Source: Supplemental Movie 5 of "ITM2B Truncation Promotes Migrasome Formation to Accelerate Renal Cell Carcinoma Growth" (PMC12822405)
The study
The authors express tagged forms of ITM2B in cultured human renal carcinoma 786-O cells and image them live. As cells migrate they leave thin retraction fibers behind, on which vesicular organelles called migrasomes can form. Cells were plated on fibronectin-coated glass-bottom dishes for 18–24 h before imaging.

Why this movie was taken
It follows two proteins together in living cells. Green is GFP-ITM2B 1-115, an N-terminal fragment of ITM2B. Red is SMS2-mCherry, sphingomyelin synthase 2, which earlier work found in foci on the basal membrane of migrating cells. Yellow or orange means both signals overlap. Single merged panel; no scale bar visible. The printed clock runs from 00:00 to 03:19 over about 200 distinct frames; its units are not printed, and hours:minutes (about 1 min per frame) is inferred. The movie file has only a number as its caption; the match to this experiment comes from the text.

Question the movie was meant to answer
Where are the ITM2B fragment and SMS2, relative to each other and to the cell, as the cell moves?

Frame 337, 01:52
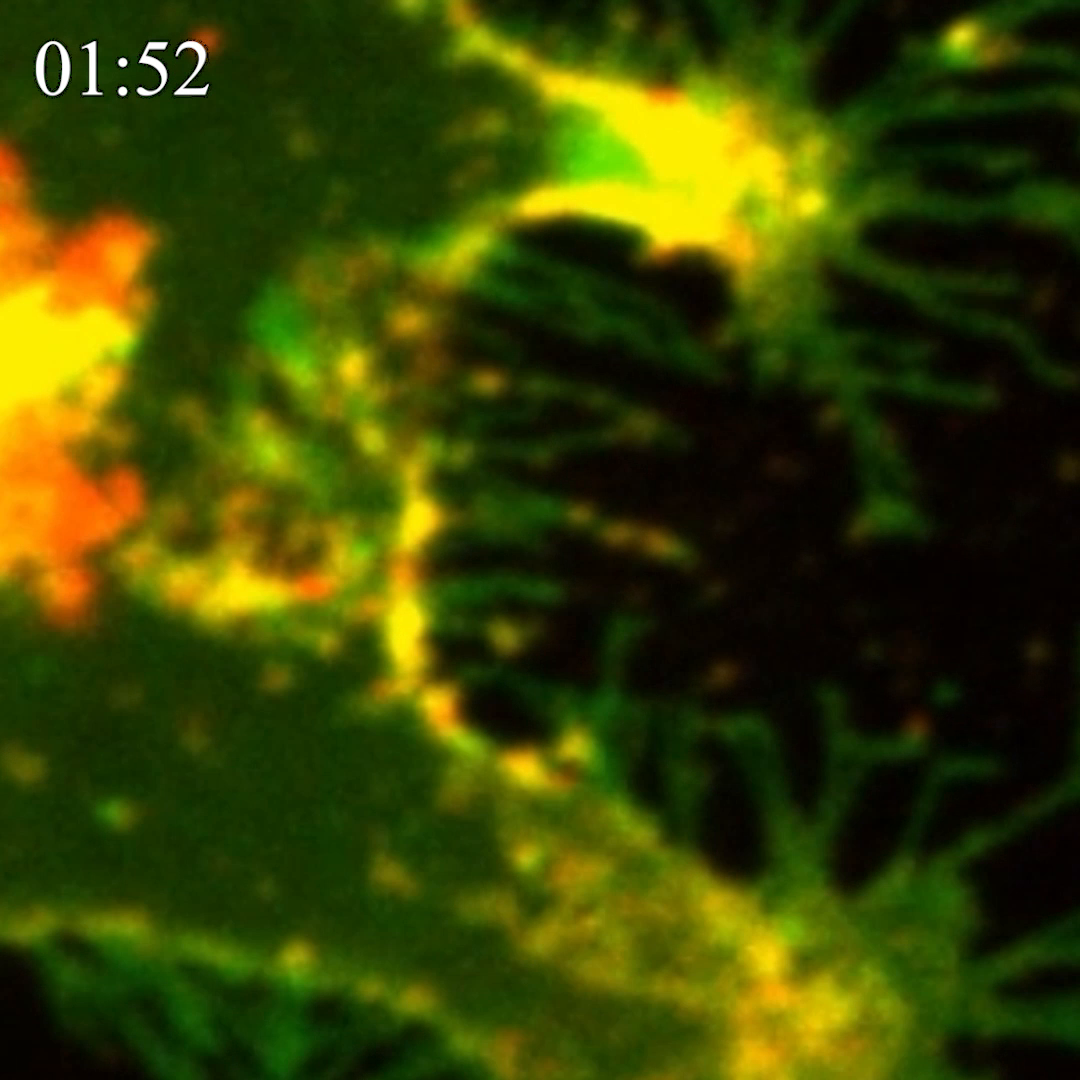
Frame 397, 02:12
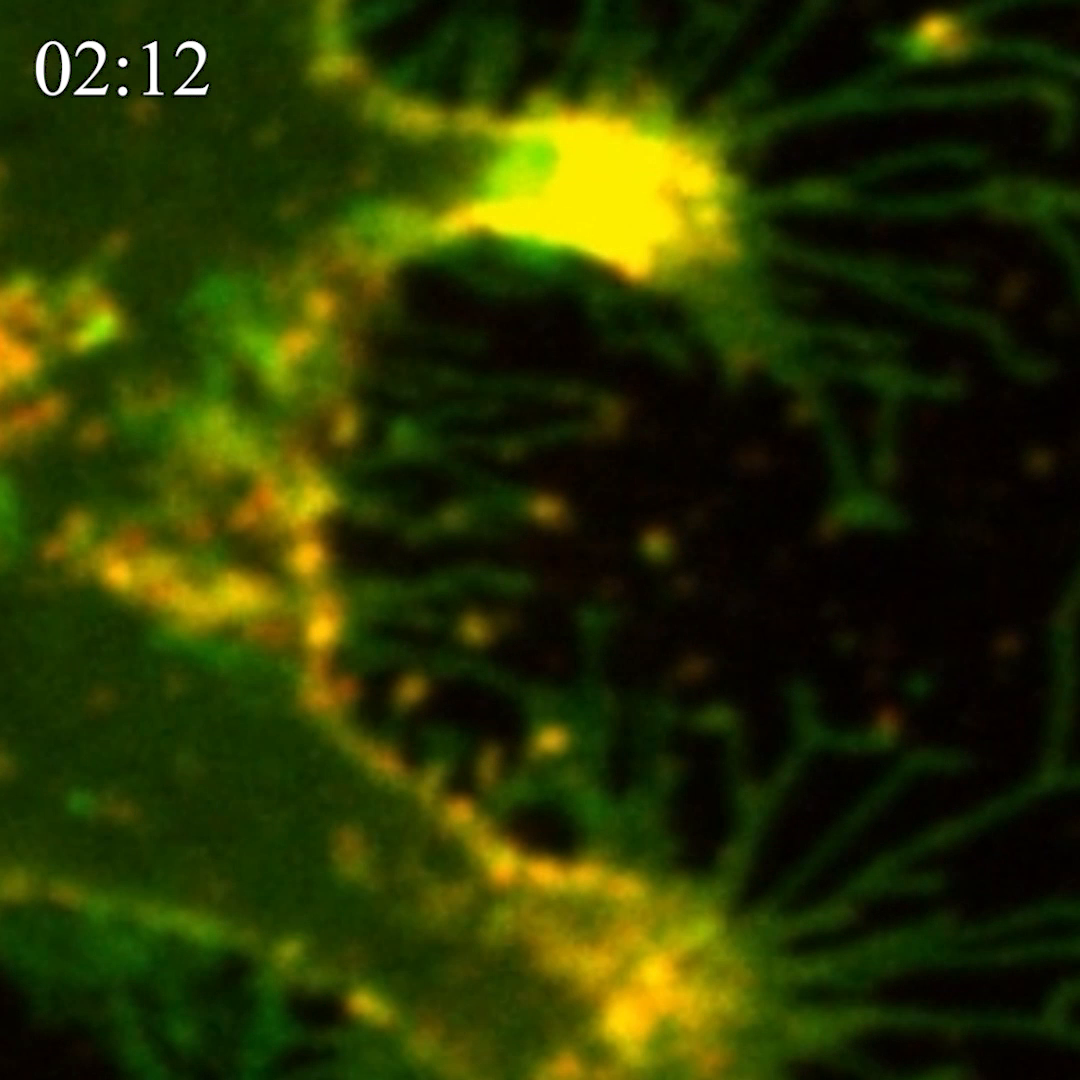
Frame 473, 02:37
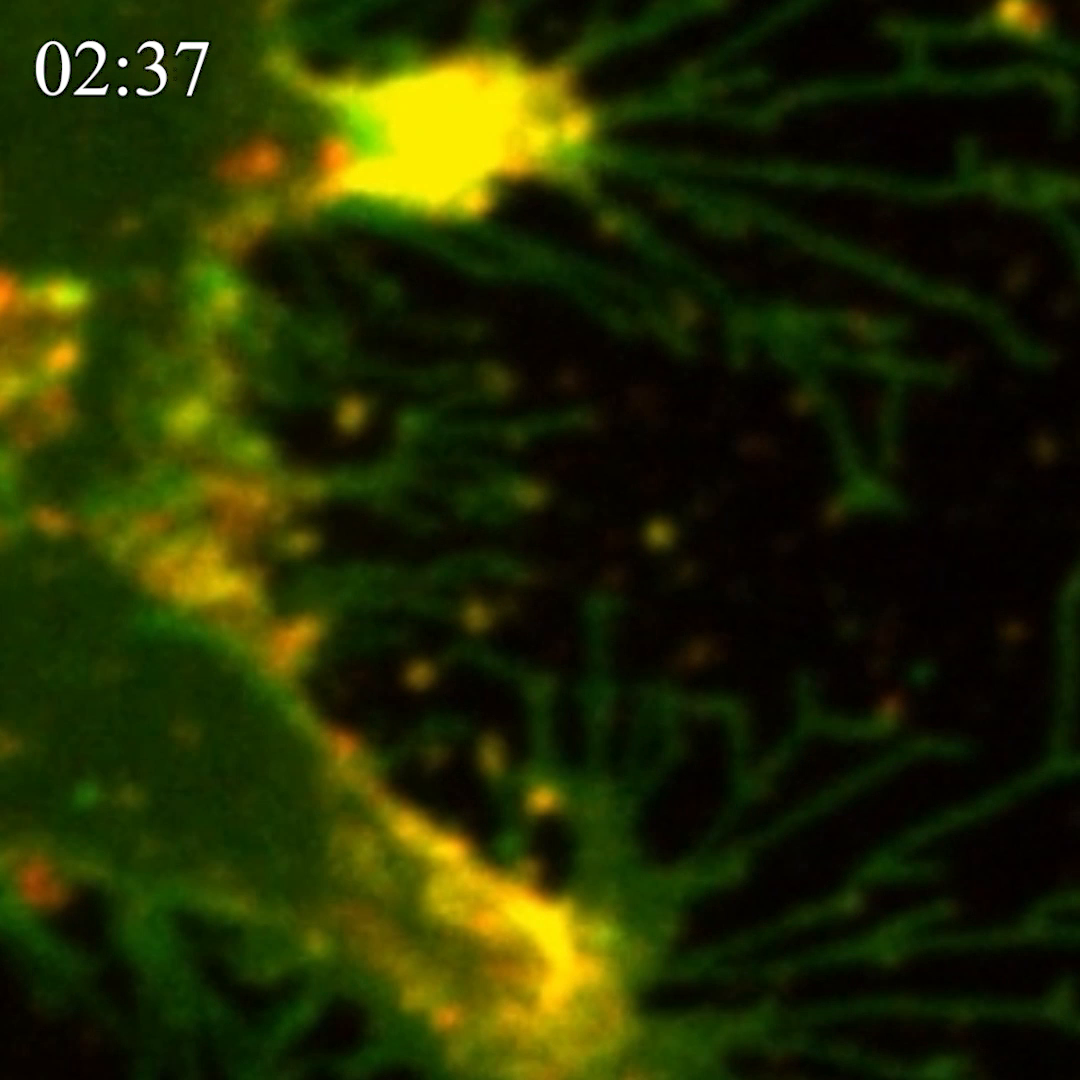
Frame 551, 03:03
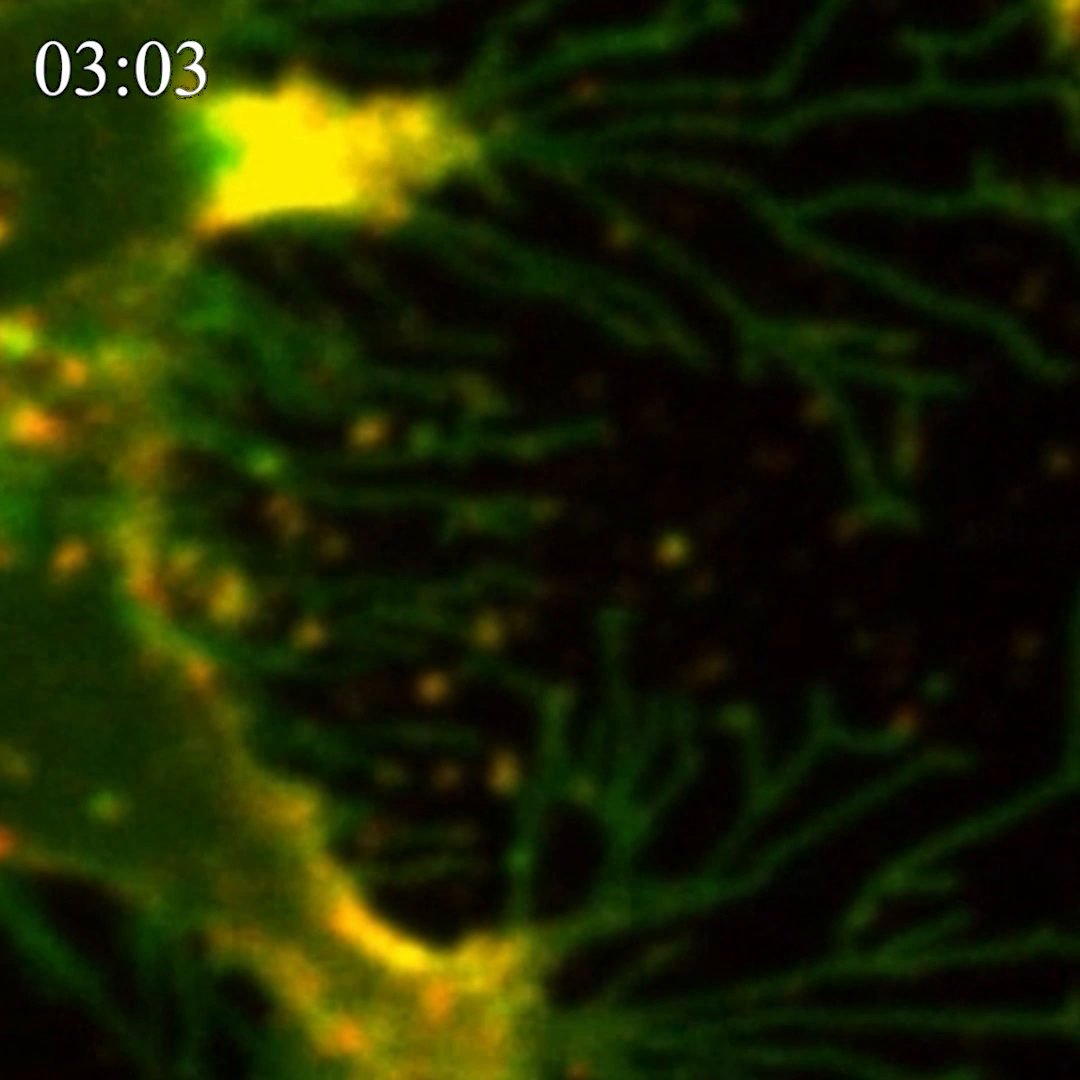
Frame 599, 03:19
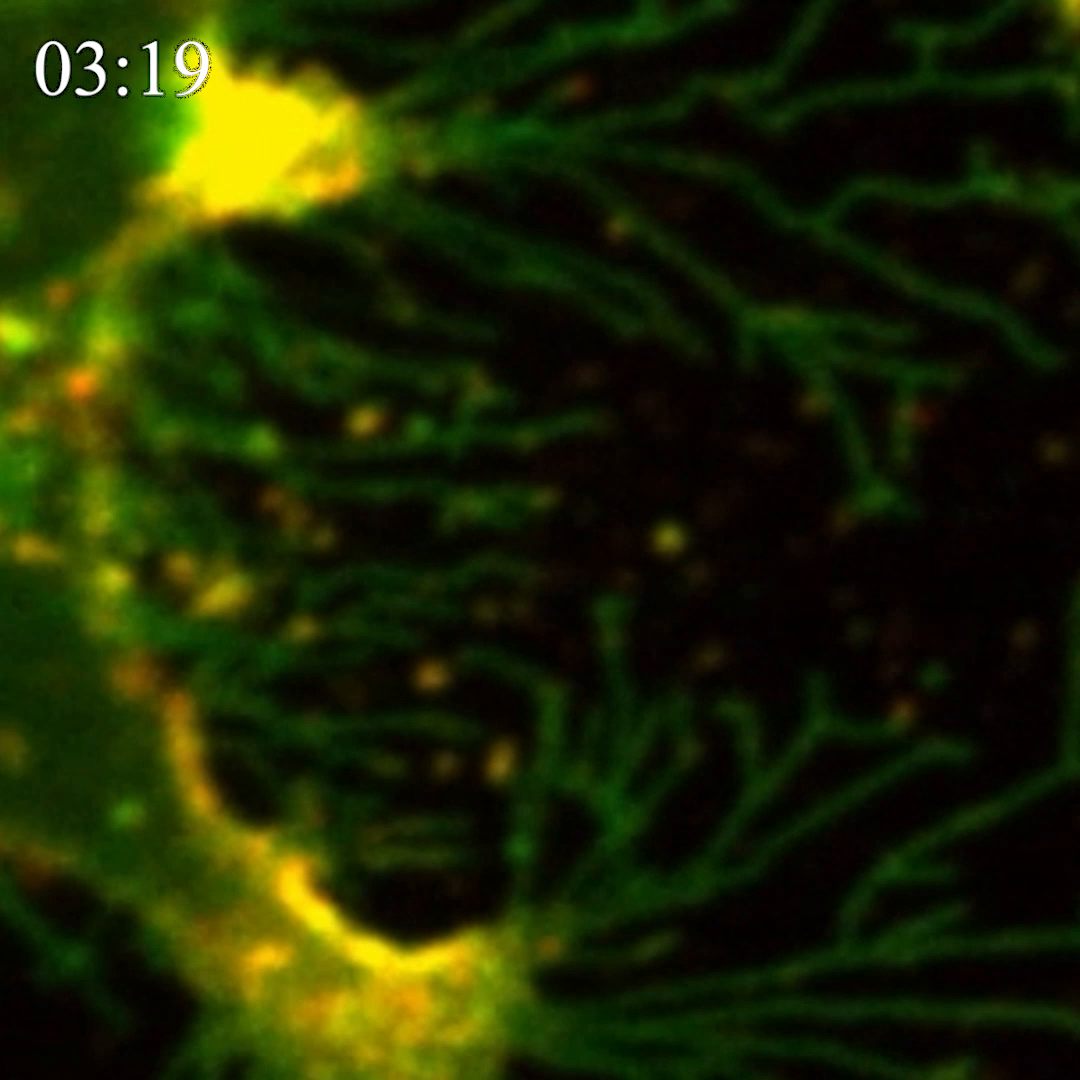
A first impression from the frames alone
Two neighbouring shed spots keep opposite compositions for about an hour. From about 02:12, a punctum carrying both proteins sits beside a smaller spot dominated by the ITM2B fragment. Both can be followed in close-up to 03:19 at nearly the same separation, and their compositions do not visibly converge. Because they are side by side under the same optics, bleed-through or general bleaching cannot easily explain the difference. The inference is that composition is set at or before release, and that the spots exchange little membrane afterwards. This could mean two classes of residue (SMS2-bearing foci and fragment-only beads on fibers) rather than one class of variable brightness. The notes treat the released fragment-rich spot as an exception and do not use this pair as an internal control.

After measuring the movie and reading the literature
Two neighbouring cell remnants stay different in colour
As one kidney cancer cell pulled away it left two membrane spots about a micrometre apart, one bright in both labelled proteins and one coloured much like the thin trailing fibers, and the difference lasted for about an hour.

First, what could not be tested. There are no raw channels, single-colour controls, membrane marker, TSPAN4 label or bleaching. So exchange between spots, the identity of each spot, and composition before release all remain inference. The evidence is one pair in one cell.

When a migrating cell retreats it leaves fibers and small membrane spots on the substrate. The first reader saw two neighbouring spots, one with both the ITM2B fragment and SMS2, the other mostly the fragment, that did not become alike.

The pair is real. After correcting stage jitter and dropping repeated frames, both spots were fitted in 68 of 68 distinct frames from about 02:12 to 03:19. The displayed red/green ratio averaged 1.25 in one and 0.50 in the other, without overlap. The 2.5-fold difference had no detectable trend and the separation held at 57 +/- 3 pixels. A second measure agreed.

"Fragment-dominated" needs care. The green spot has a small red peak, which may be SMS2 or bleed-through. Its ratio lies near the upper quartile of fibers around it, and the yellow spot's above their 95th percentile. It was outside the rim while the yellow spot was still at it. The plain reading is a bead or attachment point of fiber membrane beside an SMS2-enriched focus. Dimness does not explain it.

The pair is not exceptional. Of 42 late spots, 21 matched a window about half an hour earlier. Their ratios agreed (r 0.97, or 0.98 in 19 without the pair). The other half were not matched, so this favours persistent spots. Against strict stability, 4 of 5 low-ratio spots rose, one past 0.7, and the spread narrowed slightly (slope 0.84); 13 of 21 moved toward the median, p 0.12. Nor are two classes proven: one distribution fits about as well as two.

The inference about exchange is weak, since no connecting membrane is resolved and separate remnants need not converge. That composition is set before release fits the yellow spot, already at 1.08-1.34 by the rim. It is not shown for the green one, whose place read 0.75-0.95 as the rim passed, before settling near 0.45; rim light contaminates those values. In Movie 6 one migrasome stayed at 0.60-0.82.

The paper shows this experiment in Figure 3G, marks puncta with both signals, and reports no ratios. Anchored SMS2 foci and beaded fibers are known, and segregation of migrasome membrane was shown for TSPAN4 by bleaching. This is a small, sound measurement of largely expected behaviour.

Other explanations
(1) Two separately sorted classes of remnant (15%): possible, but in 41 and 42 spots one Gaussian fits log ratio about as well as two (BIC 62.2 vs 64.4; 65.1 vs 64.4), so classes are not shown. (2) A stacked fiber crossing or fiber end in projection (5%): a round peak persists for the whole period above nearby fiber, but equal colour is what a crossing would give, so it is not excluded. (3) Green only because dim (3%): many dimmer spots have ratio 1.1-1.8 and ratio does not track brightness (Spearman 0.09, p 0.56; 0.17, p 0.28). (4) Bleaching, focus or channel delay (2%): neither ratio falls and optics are shared. Bleed-through could supply some or all of the green spot's red, but cannot make the two spots differ.

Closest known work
Nearest: PMC10120322 (opened, passage): bleaching shows TSPAN4 recruitment to migrasomes is one-way, so migrasome membrane is laterally segregated from the fiber. Same idea of little exchange; different protein and a direct test that this movie lacks. PMC11473597 (opened, passages): SMS2 foci stay anchored and pass onto fibers as formation sites; retractosomes are 50-250 nm beads along fibers. Same two kinds of object; no ITM2B, no paired ratio. PMC9950420 (opened, passages): early swellings are largely devoid of TSPAN4 and recruit it later; there composition changes. PMC5674152 (opened, passages): integrin alpha5 is high on migrasomes, low on fibers; migrasomes are largely stationary. PMC10397319 (abstract only): PIP5K1A and Rab35 reach formation sites. The original SMS2 paper (Liang 2023) was not found and is known here only through the review. Left as new: only that one ITM2B-fragment/SMS2 pair holds a 2.5-fold ratio difference for about an hour.

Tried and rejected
Unregistered tracking lost the green spot; a first script failed. Two-class mixture: not preferred in a clear way. Brightness as cause of colour: no correlation. Visible tether between the spots: the trough (R 16-17, G 17-21) is above the darkest substrate (R about 6, G 2-3), so blur prevents a decision. Convergence over time in the pair: none detected. Convergence in the population: regression slope 0.84 and log spread falling from 0.51 to 0.44, with 13 of 21 spots closer to the median (p 0.12); a hint, not excluded as regression to the mean.

